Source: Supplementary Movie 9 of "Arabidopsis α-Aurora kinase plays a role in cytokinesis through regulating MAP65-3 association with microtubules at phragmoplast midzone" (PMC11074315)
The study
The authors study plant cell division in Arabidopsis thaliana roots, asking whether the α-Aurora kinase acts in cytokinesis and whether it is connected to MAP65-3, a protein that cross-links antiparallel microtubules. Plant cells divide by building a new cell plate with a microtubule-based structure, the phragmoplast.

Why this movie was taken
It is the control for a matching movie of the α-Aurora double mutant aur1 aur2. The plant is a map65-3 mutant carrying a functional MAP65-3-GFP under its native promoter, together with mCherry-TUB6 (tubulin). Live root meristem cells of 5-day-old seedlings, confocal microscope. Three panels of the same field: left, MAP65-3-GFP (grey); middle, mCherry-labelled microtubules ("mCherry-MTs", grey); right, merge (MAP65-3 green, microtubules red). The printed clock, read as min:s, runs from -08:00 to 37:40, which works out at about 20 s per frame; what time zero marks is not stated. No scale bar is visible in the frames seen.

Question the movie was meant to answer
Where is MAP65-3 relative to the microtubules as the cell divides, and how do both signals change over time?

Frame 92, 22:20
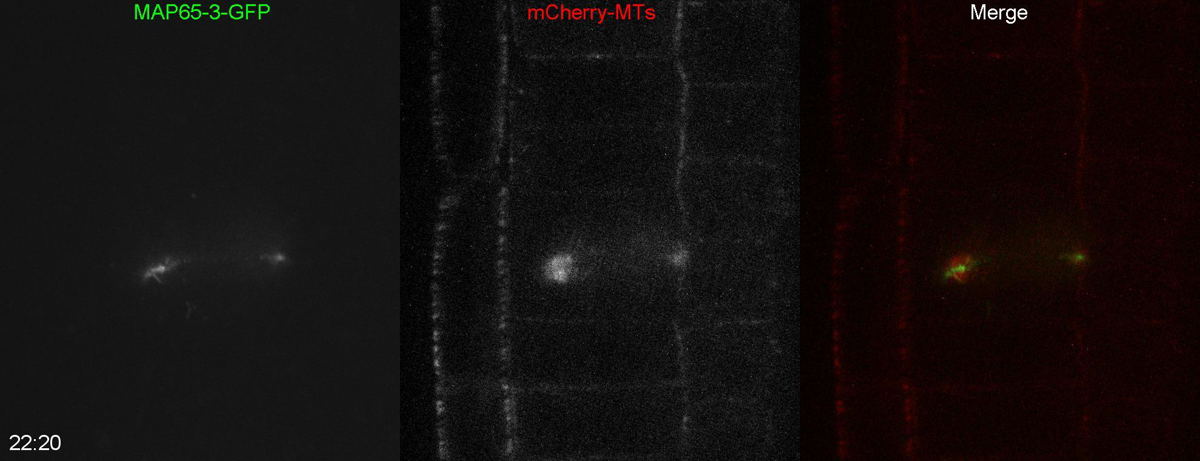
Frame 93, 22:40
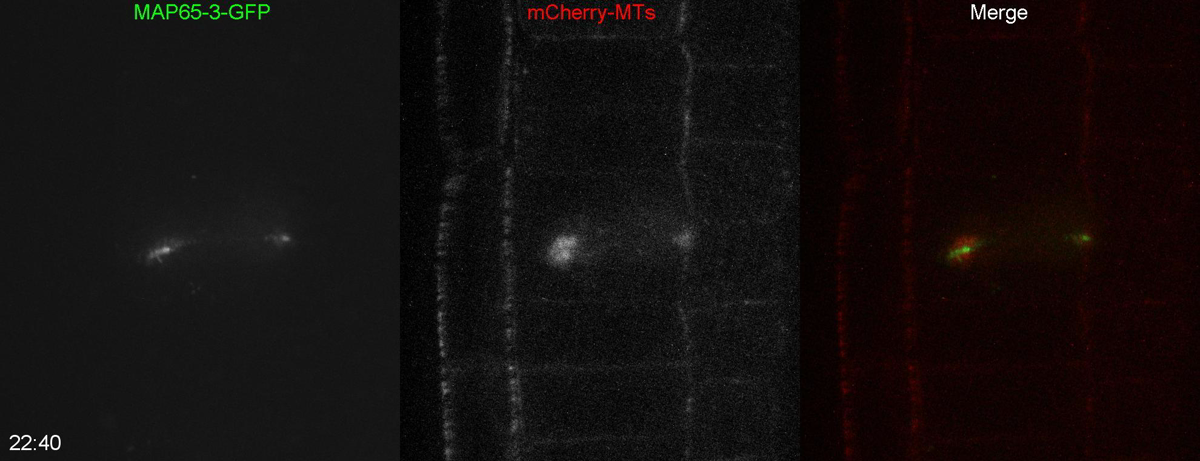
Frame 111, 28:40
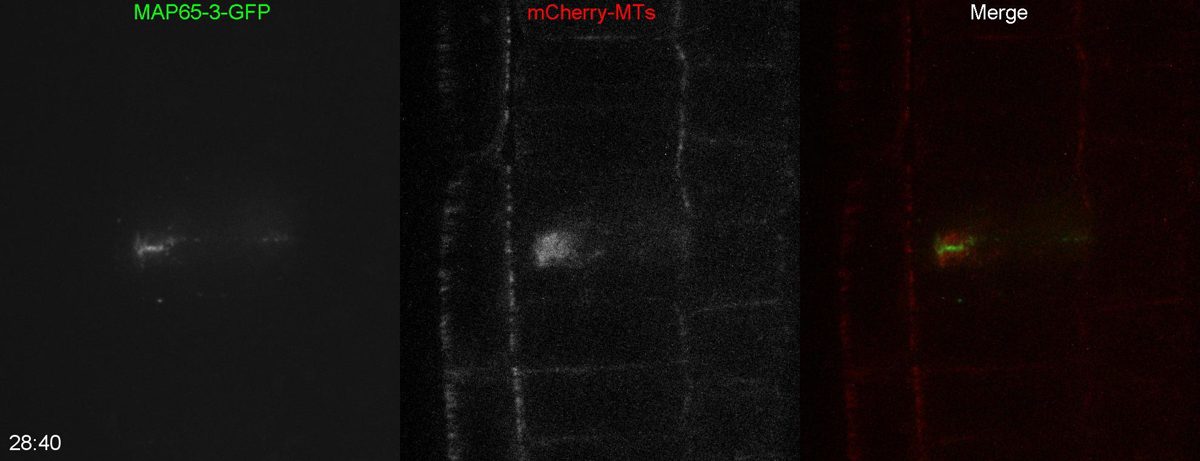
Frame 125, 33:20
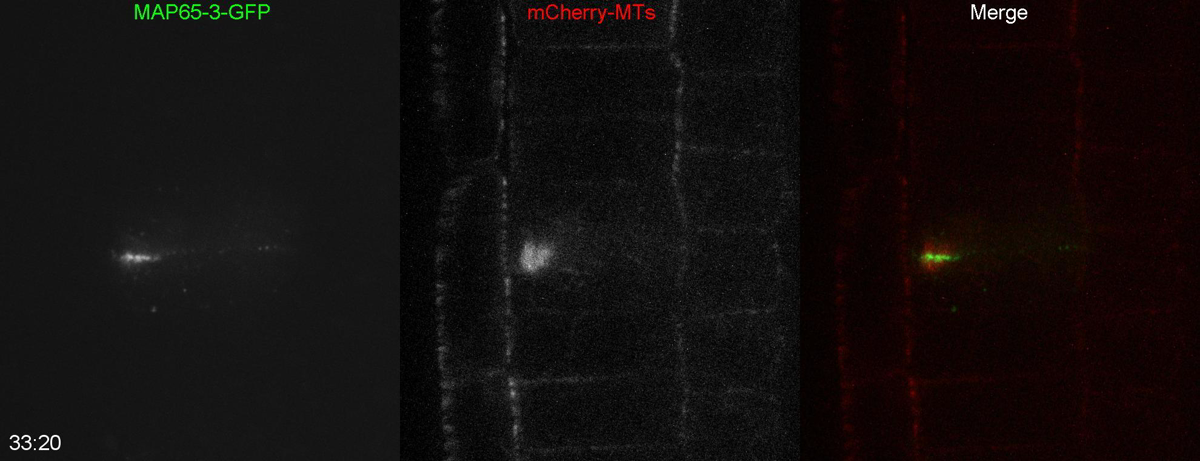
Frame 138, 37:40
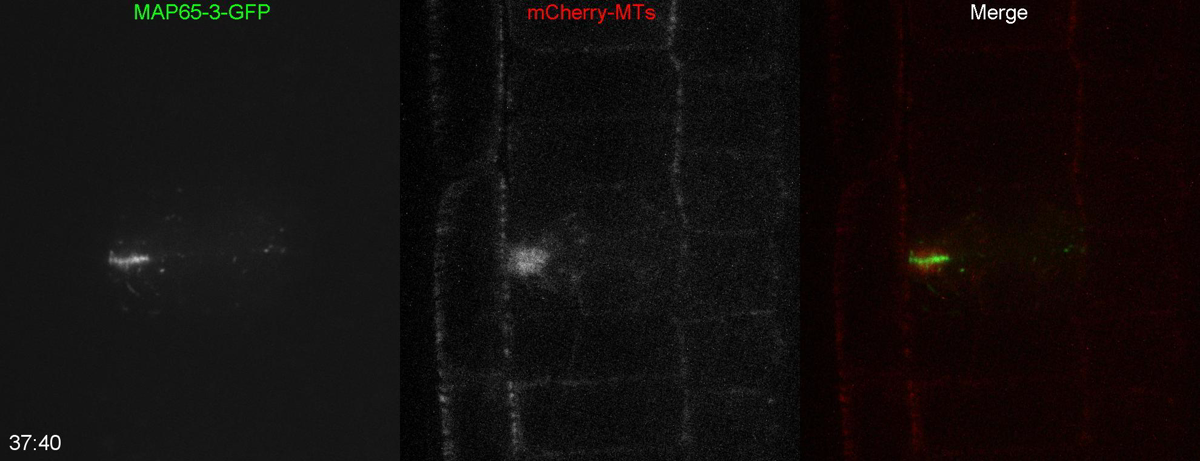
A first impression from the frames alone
Beads of MAP65-3 persist along the young plate with little tubulin beneath. Seen: a faint, beaded MAP65-3 line crosses the cleared centre for about 15 minutes with almost no matching tubulin; it weakens into separate beads by 37:40, brightest near the first-contacted wall. MAP65-3 is known as a microtubule cross-linker, so a long-lived microtubule-poor pool is not explained by the background. Inference: it could be held on plate membrane or by plate proteins, or sit on very few short overlaps below detection. This pool might mark plate regions still maturing.

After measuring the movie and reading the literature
Linker protein dots linger on new cell plate
In one normally dividing plant root cell, small fixed dots of the microtubule-linking protein MAP65-3 stayed on the new dividing wall for minutes after most microtubules there had gone; whether a few microtubules still hold them was not tested.

The cause of these beads is untested: no microtubule removal, bead FRAP or bleed-through control exists in the files, and only one unmodified control cell was filmed in two colours.

When a plant cell divides, the phragmoplast starts as a disk of microtubules, clears from the middle and moves outwards as a ring. MAP65-3, which links antiparallel microtubules, is expected to leave the middle with them. In this control cell (1 of 1) it does not leave completely.

From frame 92 a dim GFP line still crosses the plate: about 2 grey levels at the centre against a null spread of about 0.2, fading to 0.5 by the end, and at least five times stronger near the wall touched first. It is a remnant of the earlier midzone. It breaks into beads that hardly move. Most tracks are brief (median 0.33 min), but 12 of 95 last at least five minutes, against 4 of 366 off the plate; the longest lasts 12.7 minutes.

Tubulin is the harder part. Plate beads show contrast of 1.02 (0.58-1.48), a displaced null 0.12, and MAP65-3 spots away from the plate 3.24. The difference holds in three of four brightness bins and vanishes in the brightest. Nine of the ten longest tracks have tubulin within 2 SE of zero, but one bead that brightened has 4.02±0.95. So beads are tubulin-poor on average, not tubulin-free; the small excess may be short overlaps or GFP bleed-through.

Plate dots appear in 4 of 5 other movies opened, all mutant or phospho-mimic. Tubulin under them is mixed in the two movies where it could be measured, and one DD window reaches 3.46±0.86.

The source paper reports persistence in the mutant and the phospho-defective protein, and treats controls as cleared. Fig. 4e stops sampling this movie at 16:40. Fig. 5d, a wild-type cell, shows beads without comment, while the late control in Fig. 4c looks almost clear. In the review file the authors favour sparse unseen microtubules and say controls clear 'cleanly'. Supplementary Figs 4 and 5 were not opened. The SAC9 study, the nearest other paper opened in part, reports gradual loss in wild type and persistence in sac9-3.

My judgement: a real but faint remnant, a new instance of a known kind. Sparse residual overlaps are likelier (about 0.6) than membrane or protein retention (about 0.2). Left as new is a small qualification: one control cell, plus one published wild-type still, keeps some beads. Whether this is usual in control cells is not known.

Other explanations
1. MAP65-3 held on plate membrane or by plate proteins (TRAPPII, Kinesin-12, BUB3.1), without microtubules: about 0.2. For: fixed positions, less tubulin than off-plate spots in three of four bins; beads lie on FM4-64-stained plates in S11, S17 and the WT cell of Fig. 5d; a reviewer argued for it in the mutant. Against: tubulin excess above null, 4.02±0.95 at the brightening bead, 3.46±0.86 in one S15 window. Overlap with FM4-64 shows position, not binding.

2. Out-of-focus light from the ring-shaped phragmoplast above and below the plane: about 0.1. For: a diffuse GFP and tubulin haze surrounds the plate. Against: sharp fixed beads are not haze. It may supply some of the faint central line.

3. Noise, compression, drift or duplicated frames: under 0.05. Against: checks.

4. Excess or imperfect GFP fusion: not testable here; the paper calls it functional, native promoter. About 0.05, and it could add to any of the above.

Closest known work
Nearest: PMC11074315 (source; opened). Same kind of pool, stronger in aur1 aur2 and AA, with the microtubule question already argued in its review file. Left as new: only that 1 control cell also keeps fixed beads after 22 min, with their lifetimes and tubulin content measured.

PMC10355833 (SAC9; passages read): in WT the MAP65-3-GFP domain, about 2 µm, 'gradually decreased in later stages to eventually disappear'; in sac9-3 it persists at the inner plate and marks branches. Same late decline; the passages read do not describe fixed tubulin-poor beads in WT.

Not opened, search results only: PMC6747500, PMC9643714, PMC12516131. Steiner 2016 (PLEIADE/MAP65-3 linking membrane and microtubules) is cited in the review file, was not returned by search and was not read, so prior description cannot be excluded.

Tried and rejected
Global phase-correlation registration was unstable and was replaced by a wall-based local search. A first bead-tubulin average with a wide ring, 0.5±0.22, looked close to zero; the tighter local contrast with a displaced null gave a small positive value, so 'no tubulin' was dropped. Bleed-through cannot be separated: a stationary off-plate dot with GFP 29 had tubulin 2.4, allowing up to about 8%. Bleaching was not separated from true loss. The idea that beads only decay was dropped because one brightened. The older cross-wall at frames 1-24 carries beads but its age is unknown, so it was not counted.

